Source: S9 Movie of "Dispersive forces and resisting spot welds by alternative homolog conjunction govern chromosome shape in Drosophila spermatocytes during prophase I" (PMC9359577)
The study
The authors use live imaging of Drosophila melanogaster spermatocytes with chromosomal aberrations to study how chromosomes are arranged in the nucleus before meiosis I, how homologs stay linked without crossovers, and how they then segregate.

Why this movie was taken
It follows one spermatocyte heterozygous for T(2;3)ftzRpl, a simple reciprocal translocation between the two large autosomes, chromosomes 2 and 3. Normal and translocated copies are expected to pair as one group with four centromeres. Green is Cenp-A/Cid-EGFP (centromeres); magenta is His2Av-mRFP (chromatin). Spheres mark tracked centromeres: red, X and Y; green, chromosome 4; yellow and blue, chromosomes 2 and 3 (this assignment may contain mistakes). Thin lines, visible in the last frame, appear to be recent tracks. Single panel; spinning-disc z stacks (46 planes, 0.5 µm apart), probably shown as projections, about 11 s apart. Magenta display was adjusted over time. Printed clock (min:sec) 0:00 to 66:34. Scale bar 3 µm.

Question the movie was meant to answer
How do the shape of the translocation chromosome group and the positions of its four centromeres change during meiosis I, and where does each centromere go?

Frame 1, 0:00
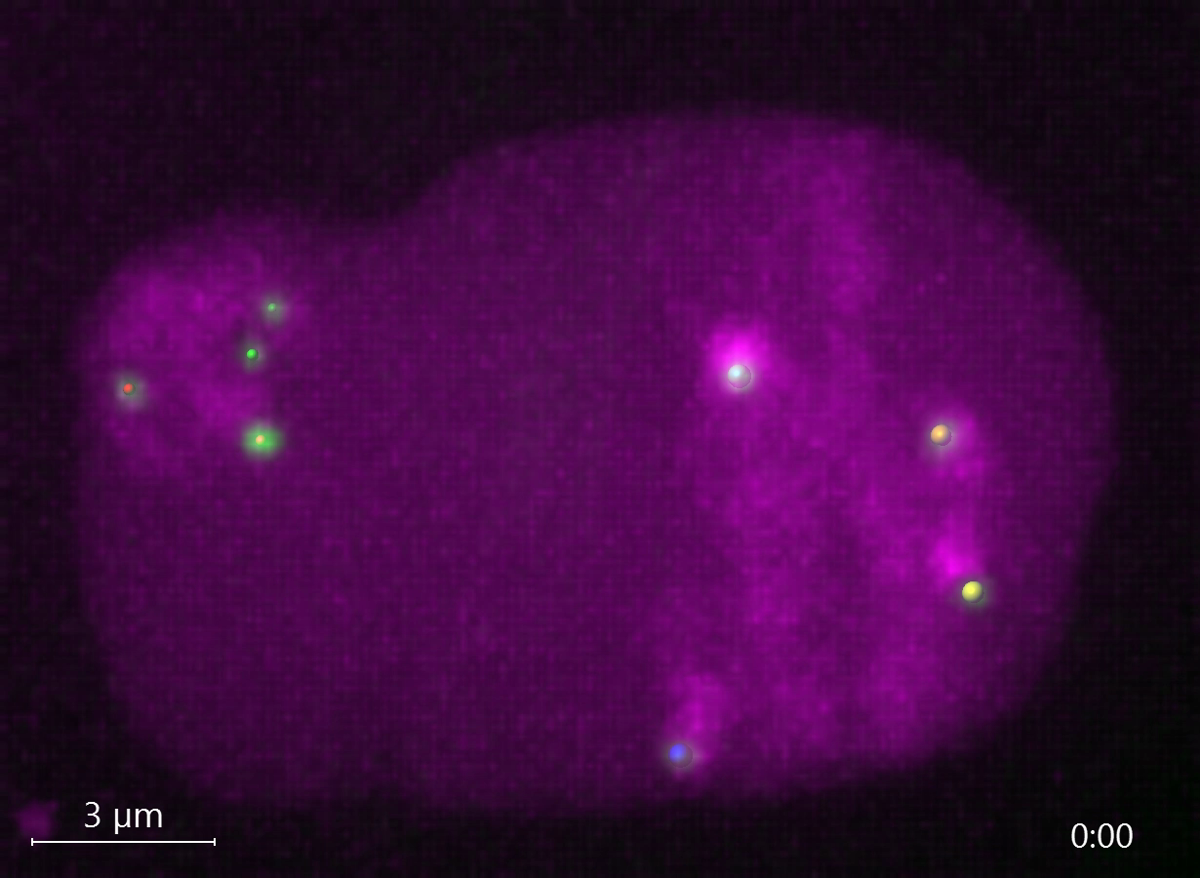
This is a primary spermatocyte nucleus shortly before meiosis I. Drosophila males pair homologs without crossovers or a synaptonemal complex. Known work shows that bivalents are instead held together until anaphase I by conjunction proteins such as MNM, SNM and UNO. Teflon helps recruit them to autosomes earlier but is no longer detectable in late spermatocytes (PMC9767379). Normally chromosomes 2, 3 and X–Y occupy three separate territories, with the small fourth chromosomes often near X–Y. Here the reciprocal translocation should let each exchanged chromosome pair partly with 2 and partly with 3, forming a quadrivalent. The spindle must then orient four linked centromeres, and only some two-to-two (alternate) arrangements give balanced gametes.

The nucleus is still in late prophase: His2Av fills a sharply bounded nucleoplasm about 17 µm long, so the envelope probably still retains it, and the chromatin is diffuse. The four large-autosome centromeres share one broad territory, as expected for a quadrivalent, while the X, Y and fourth-chromosome centromeres lie in a compact territory at the opposite side. The Cid spots of the autosomes sit micrometres apart, so pairing is not holding these centromeres together; each presumably represents a closely joined sister pair. Dense His2Av beside several of them is probably pericentromeric heterochromatin. No spindle-driven movement can be judged yet.

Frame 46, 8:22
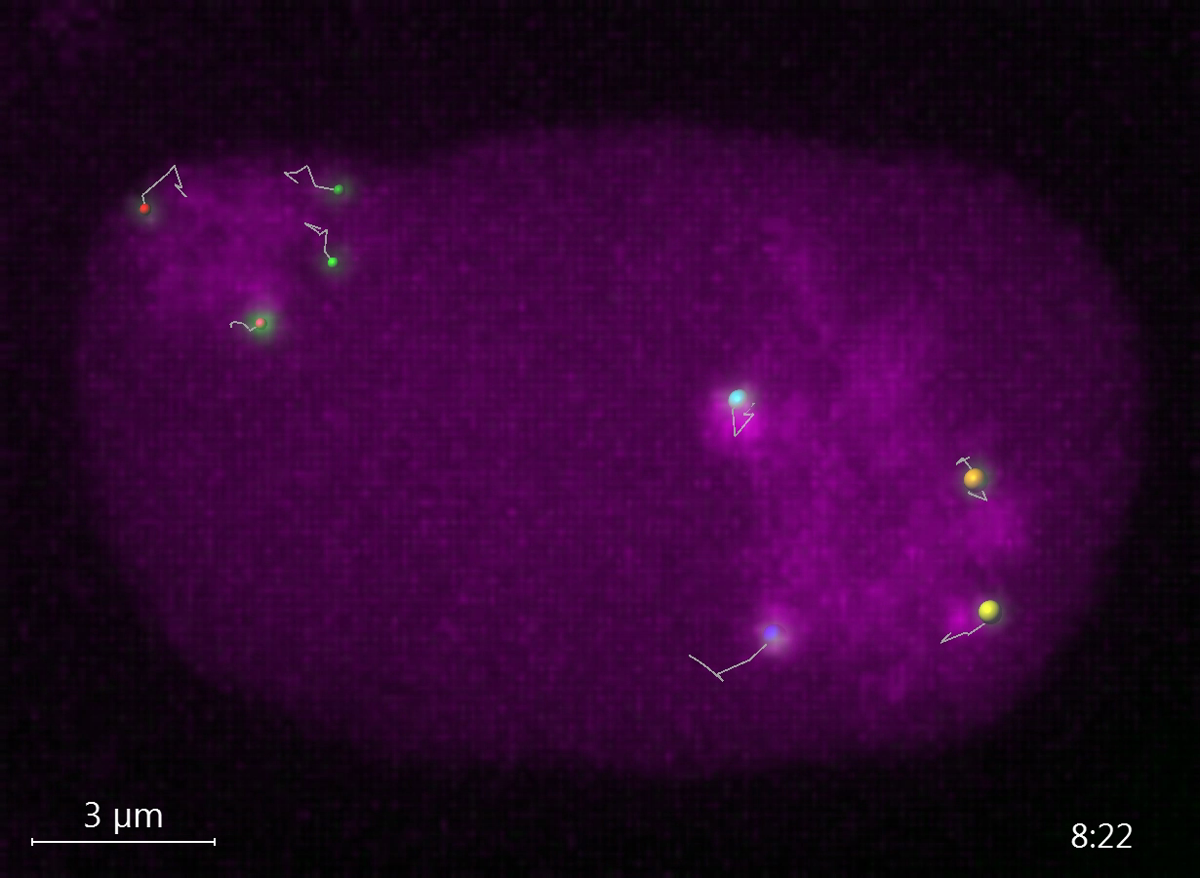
The spermatocyte is still in late prophase, but the quadrivalent is starting to gather itself in. The autosomal His2Av territory, which earlier stretched nearly across the nucleus, has drawn away from the envelope into a more compact mass. The outlying autosomal centromere has come in with it: its distance to the innermost one shrinks fairly steadily from about 6.4 to 4 µm in projection. Early condensation, probably condensin-driven, would produce this slow, unequal shortening, although a tilt in depth could contribute.

Meanwhile individual centromeres wander back and forth by up to a micrometre or so and often reverse within a minute or two, with no sustained poleward run. The nucleoplasmic His2Av is still sharply bounded, so spindle capture is unlikely yet. Motion transmitted through the envelope by cytoplasmic microtubules is one possible cause, and the smoothing of the nuclear lobes shows that the envelope is deformable. The X–Y and fourth centromeres remain in their own distant territory, so the autosomal group is condensing independently.

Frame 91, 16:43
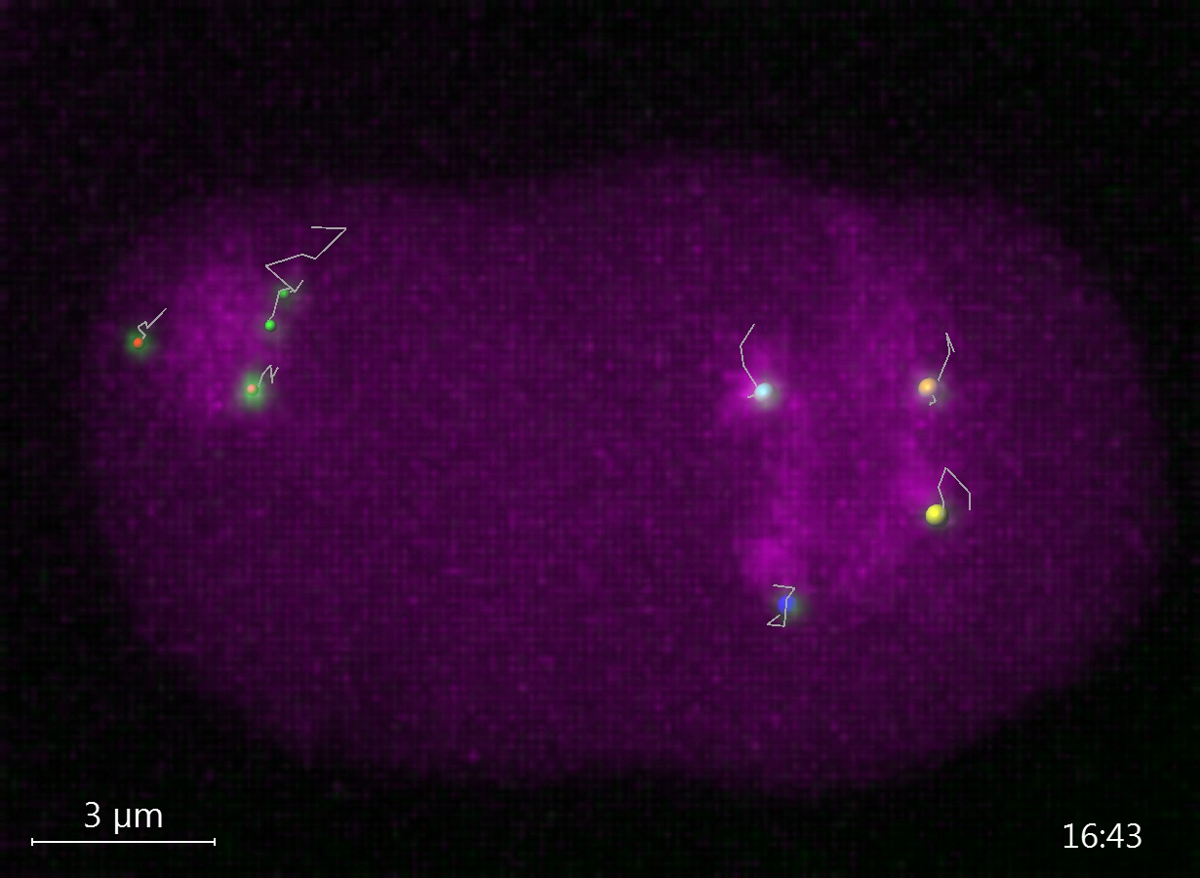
The quadrivalent is condensing further along the nucleus's long axis, and its interior is beginning to resolve. Between the inner and outer pairs of autosomal centromeres, the gaps close from roughly 4 and 3.5 µm to just under 3 µm in projection, while spacing within each pair changes little. His2Av now runs in two denser bands, one along each pair, with a paler strip between them, probably chromosome arms emerging from the diffuse territory.

From about 11 to 14 minutes, the two outer centromeres sweep sideways together by some 3 µm, partly with drift of the whole nucleus, then partly return. The inner pair follows less far. This coordinated motion fits a physical linkage, but its reversal argues against stable spindle attachment. Nucleoplasmic His2Av remains bounded, while that end of the nucleus becomes pointed and then rounds again, consistent with cytoplasmic forces acting on the envelope (microtubules are unlabelled).

The X–Y territory has also compacted, still far from the autosomes, so condensation appears nucleus-wide.

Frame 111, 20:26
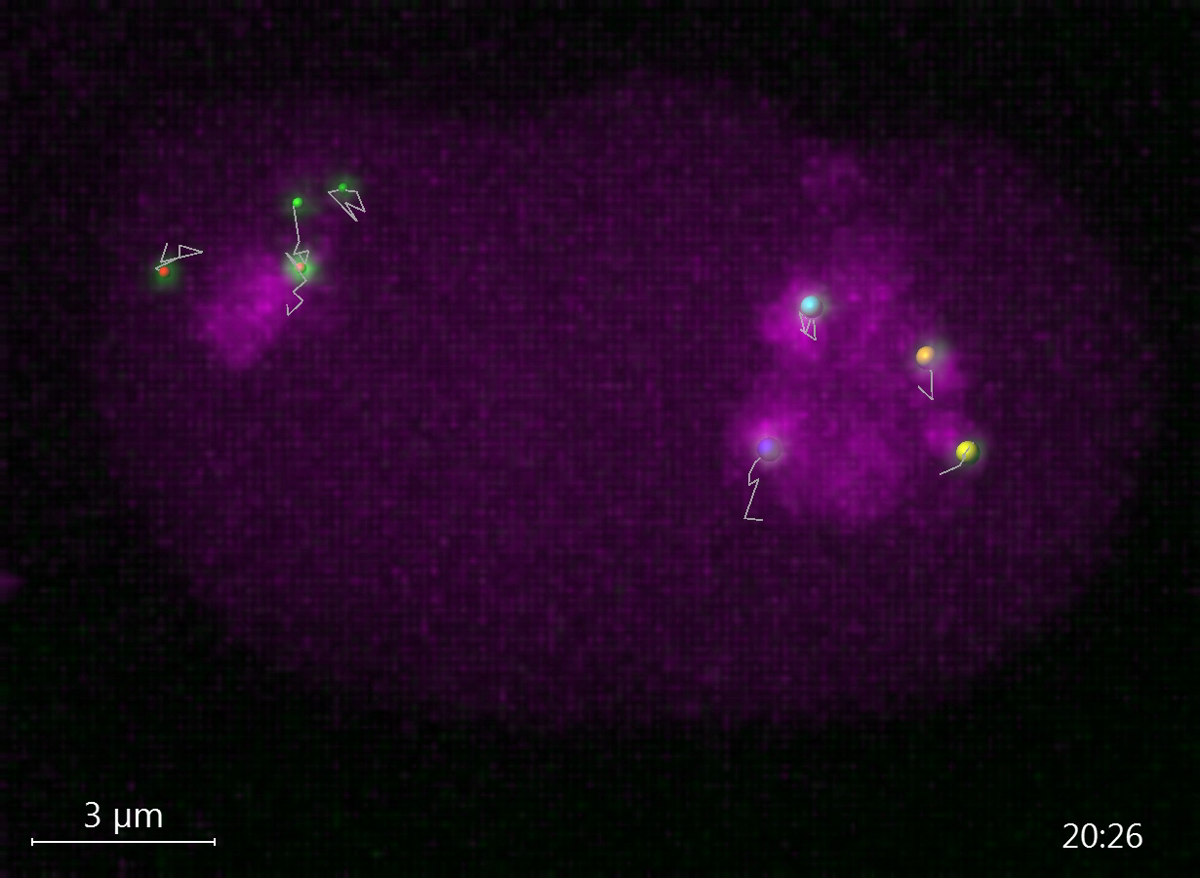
The quadrivalent is now compacting across its width, along the axis that had barely changed before, while the nuclear barrier begins to give way. The inner two autosomal centromeres first spread from about 3.5 to 4.2 µm apart in projection, then close to about 2.6 µm after 18 minutes, mostly because one moves inward beyond the nucleus's own drift. The outer pair behaves differently, closing to about 1 µm and reopening to 1.7 µm. This mix suggests condensation shortening the linked chromosomes on top of reversible jostling, rather than stable spindle tension, though depth changes could contribute.

The two chromatin bands give way to a rounder, clumpier mass, with dense His2Av near each centromere (probably pericentromeric heterochromatin). A faint patch lingers near the envelope, perhaps an arm not yet drawn in.

The X–Y chromatin becomes a tighter body, while both fourth-chromosome centromeres move out to its flank, separating to about 1.4 µm. Nucleoplasmic His2Av still has a clear outline, but from about 19 minutes it starts to fade and by 20:26 has lost about a quarter to a third of its signal while the chromosomes stay bright. Free histone is therefore probably already leaking out, which places the cell at the onset of nuclear envelope breakdown rather than simply in late prophase.

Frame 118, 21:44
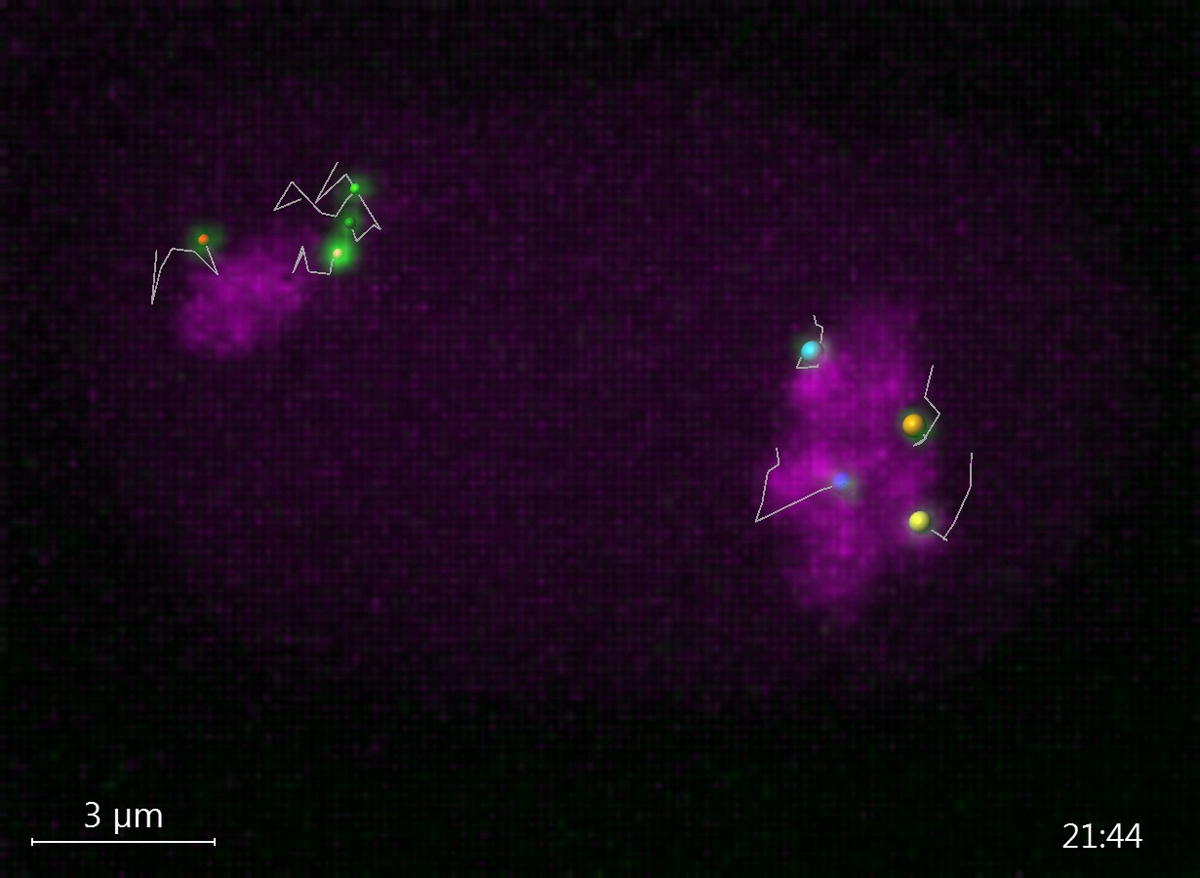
The spermatocyte is passing through nuclear envelope breakdown into prometaphase. Free nucleoplasmic His2Av falls steadily to between a third and a half of its prophase level while the chromosomes stay bright, which fits histone leaking out; display adjustment alone would not easily change that contrast. The nuclear outline dims without clearly blurring, which fits earlier evidence that in these cells the lateral envelope persists and only the polar regions open (PMC5957430).

The quadrivalent first shifts sideways as a unit, by about 0.7 µm between 20:48 and 21:10, without a matching move of the X–Y body. The faint strand toward the envelope disappears by 21:10, consistent with an arm being drawn in. Then one inner centromere runs about 1.2 µm in 11 s and continues slightly in the same direction, ending about 1.4 µm from an outer centromere in projection, versus 3.3 µm before. Dense His2Av trails behind it while the other centromeres barely move, so a local force probably acts on that kinetochore. First microtubule capture is possible (microtubules are unlabelled), but this is only about 2.5 min after the fading began, whereas kinetochore jumps in normal spermatocytes start about 5 min after breakdown (PMC5957430). The run is too brief to show stable orientation. X, Y and fourth centromeres still wander locally.

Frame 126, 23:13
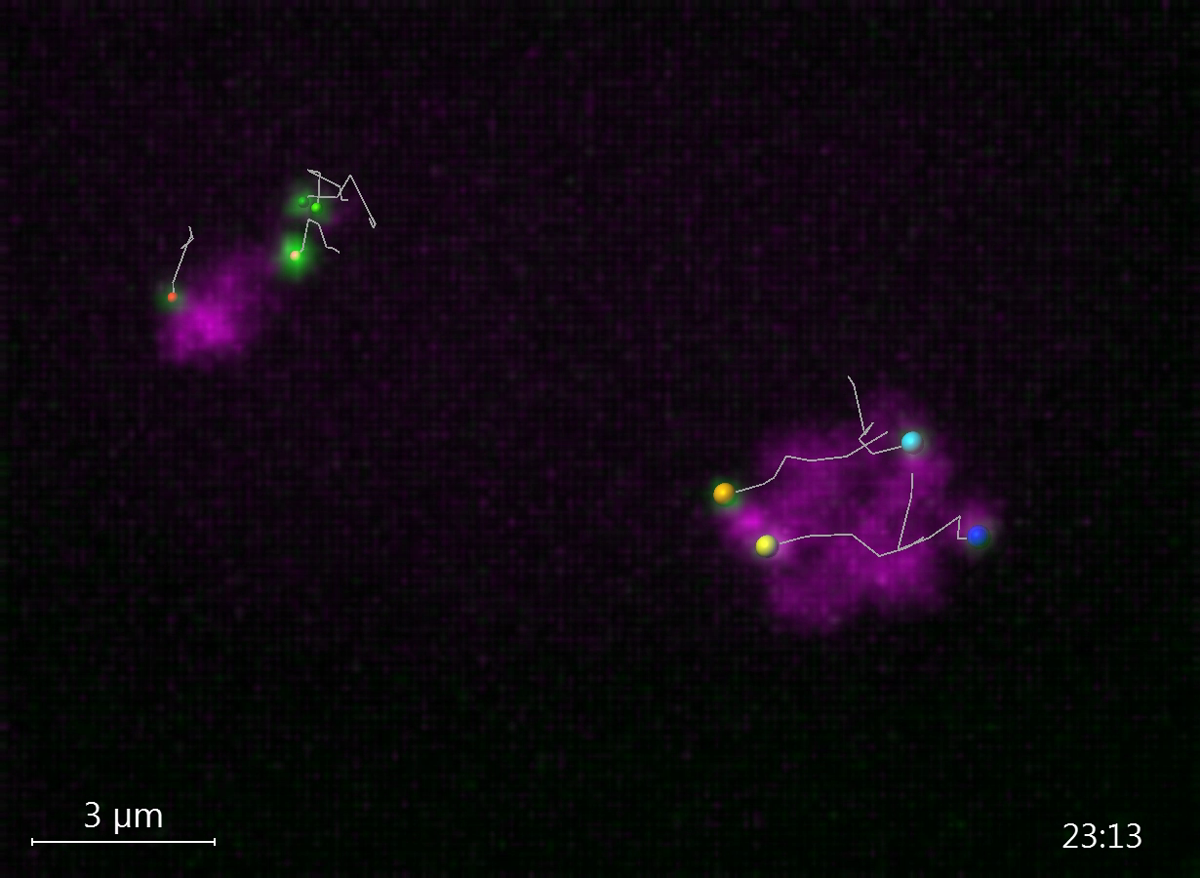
The quadrivalent reverses end for end and then widens along the new axis, probably as its kinetochores come under pull from opposite spindle poles (microtubules unlabelled). The two outer centromeres cross to the nucleus-interior side, one from about 21:55 and the other mainly after 22:28, while the two inner ones move outward. Displacements of 2–3 µm, mostly sustained in direction after 22:28, contrast with the earlier reversals. The two pairs that lay together in prophase thus change places rather than re-sort, and their separation dips to about 0.7 µm in projection before reopening to 3.3 µm by 23:13. A turn of the whole group through depth could explain part of this. However, the centromeres do not all start together, and the chromatin lengthens along the new axis to about 4.3 µm while shortening across it from nearly 5 to 3.4 µm, which a rigid turn about that cross axis would not produce. Conjunction probably still links the group, letting tension build.

If the chromosome assignments are right, each side holds centromeres of one chromosome type, an adjacent-2-like arrangement giving unbalanced gametes if kept; it may still be reoriented. Two tracks pass within about 0.3 µm at 22:28, so an identity swap is possible.

Nucleoplasmic His2Av is almost gone, supporting prometaphase. The X and Y centromeres stay about 2 µm apart without comparable stretching, so strong tension is evident only in the quadrivalent so far.

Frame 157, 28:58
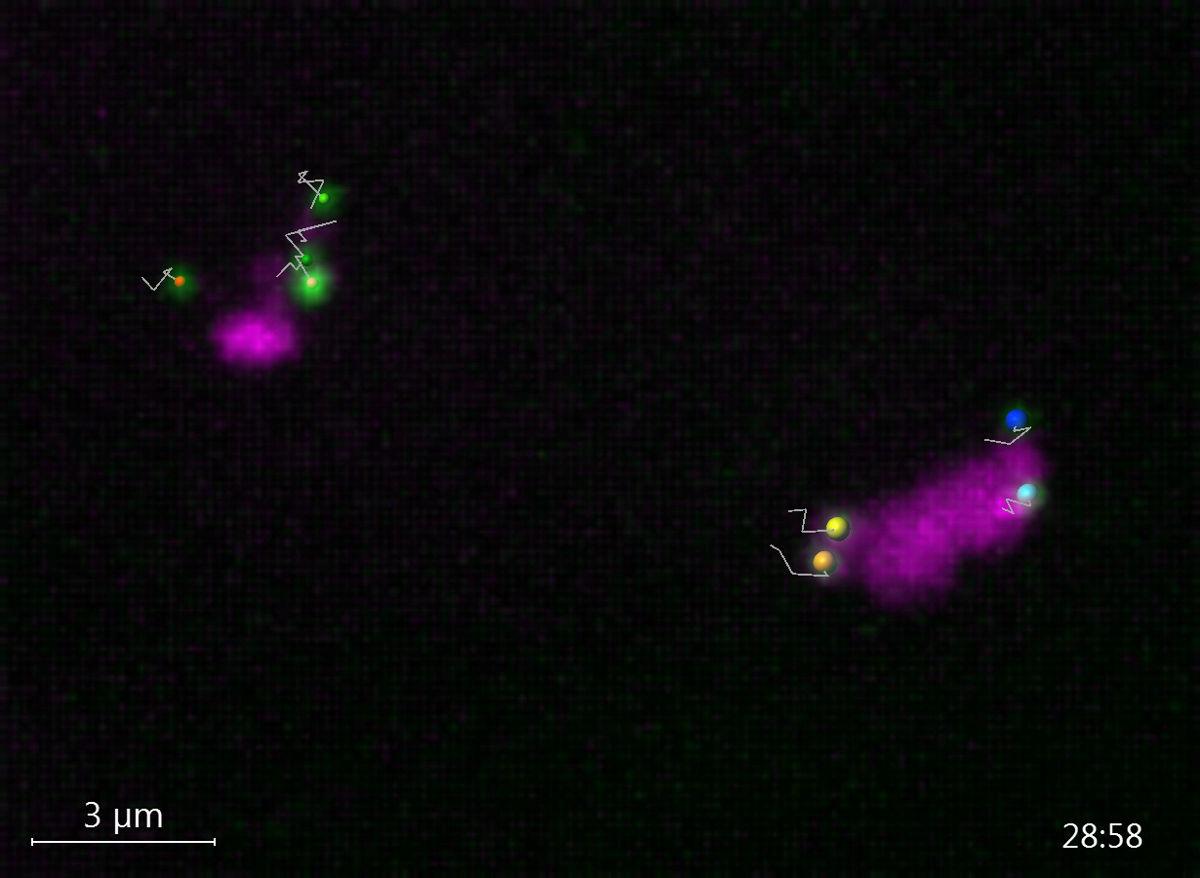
The quadrivalent is holding its bipolar orientation, probably under sustained but fluctuating spindle pull, while its chromatin is drawn into a slim rod. The same two pairs of autosomal centromeres stay at opposite ends for nearly six minutes. Distance between the pairs rises from about 3.3 to 4.3 µm in projection by 26:00, then relaxes to about 3.5 µm. Conjunction therefore probably still holds, since failure should let them keep separating. His2Av narrows across that axis from about 3.4 to 1.7 µm and loses its lobes, as tension and condensation together would produce, though turning in depth may add to it.

Centromeres within each pair still approach, part and swing around each other, so two neighbouring kinetochores, probably facing one pole, are not rigidly joined. No reorientation occurs: the adjacent-2-like arrangement persists if assignments are right.

X–Y chromatin tightens but remains more than 10 µm away, with its centromeres about 2 µm apart and still wandering. The fourth-chromosome centromeres separate to about 1 µm, without clear stable orientation.

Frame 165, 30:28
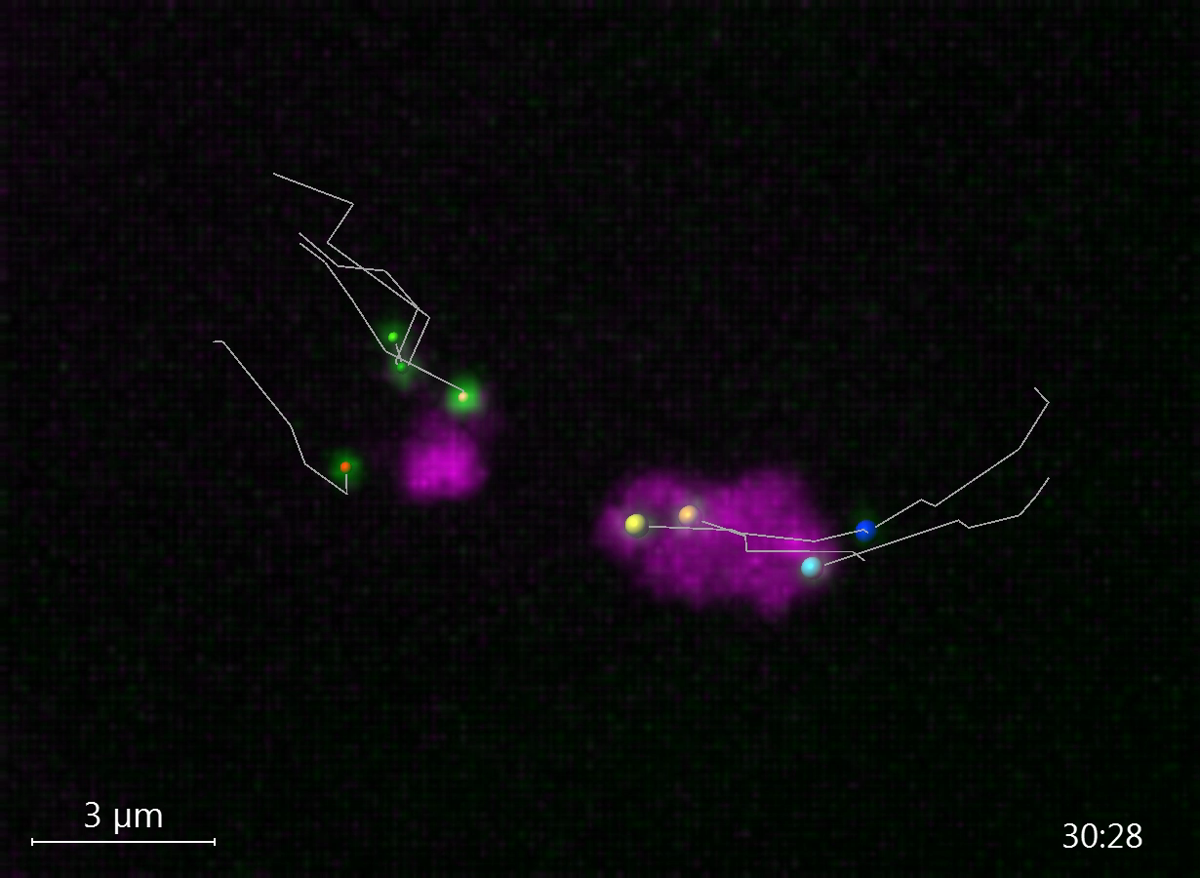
The spindle is now probably bringing the chromosome groups together, congressing them toward its equator. Until 29:43 the centromeres mostly jostle in place. Then the quadrivalent and the X–Y chromatin each travel about 3.5 µm toward one another, cutting their separation from about 11 to under 5 µm in projection within 45 s. Opposite directions rule out whole-nucleus drift, though spindle movement may contribute.

The quadrivalent slides along its own long axis, with all four centromeres moving the same way. The same pair leads, so the earlier orientation holds, and the pole ahead probably pulls harder than the one behind. The pairs stay about 3.4 µm apart during most of the run, as linked chromosomes under opposing pull would. In the last 11 s they close to about 3 µm, mainly because one trailing centromere lunges forward by about 2.4 µm, passing its partner. The leading two also keep moving forward but unequally, by roughly 1.6 and 0.7 µm, so one comes to lag the other, and the His2Av rod broadens. The lunge may reflect a trailing kinetochore briefly losing its rearward pull or gaining a forward one; tilting in depth could add to it.

X and Y centromeres stay about 2 µm apart as they travel, with both fourth-chromosome centromeres moving alongside.

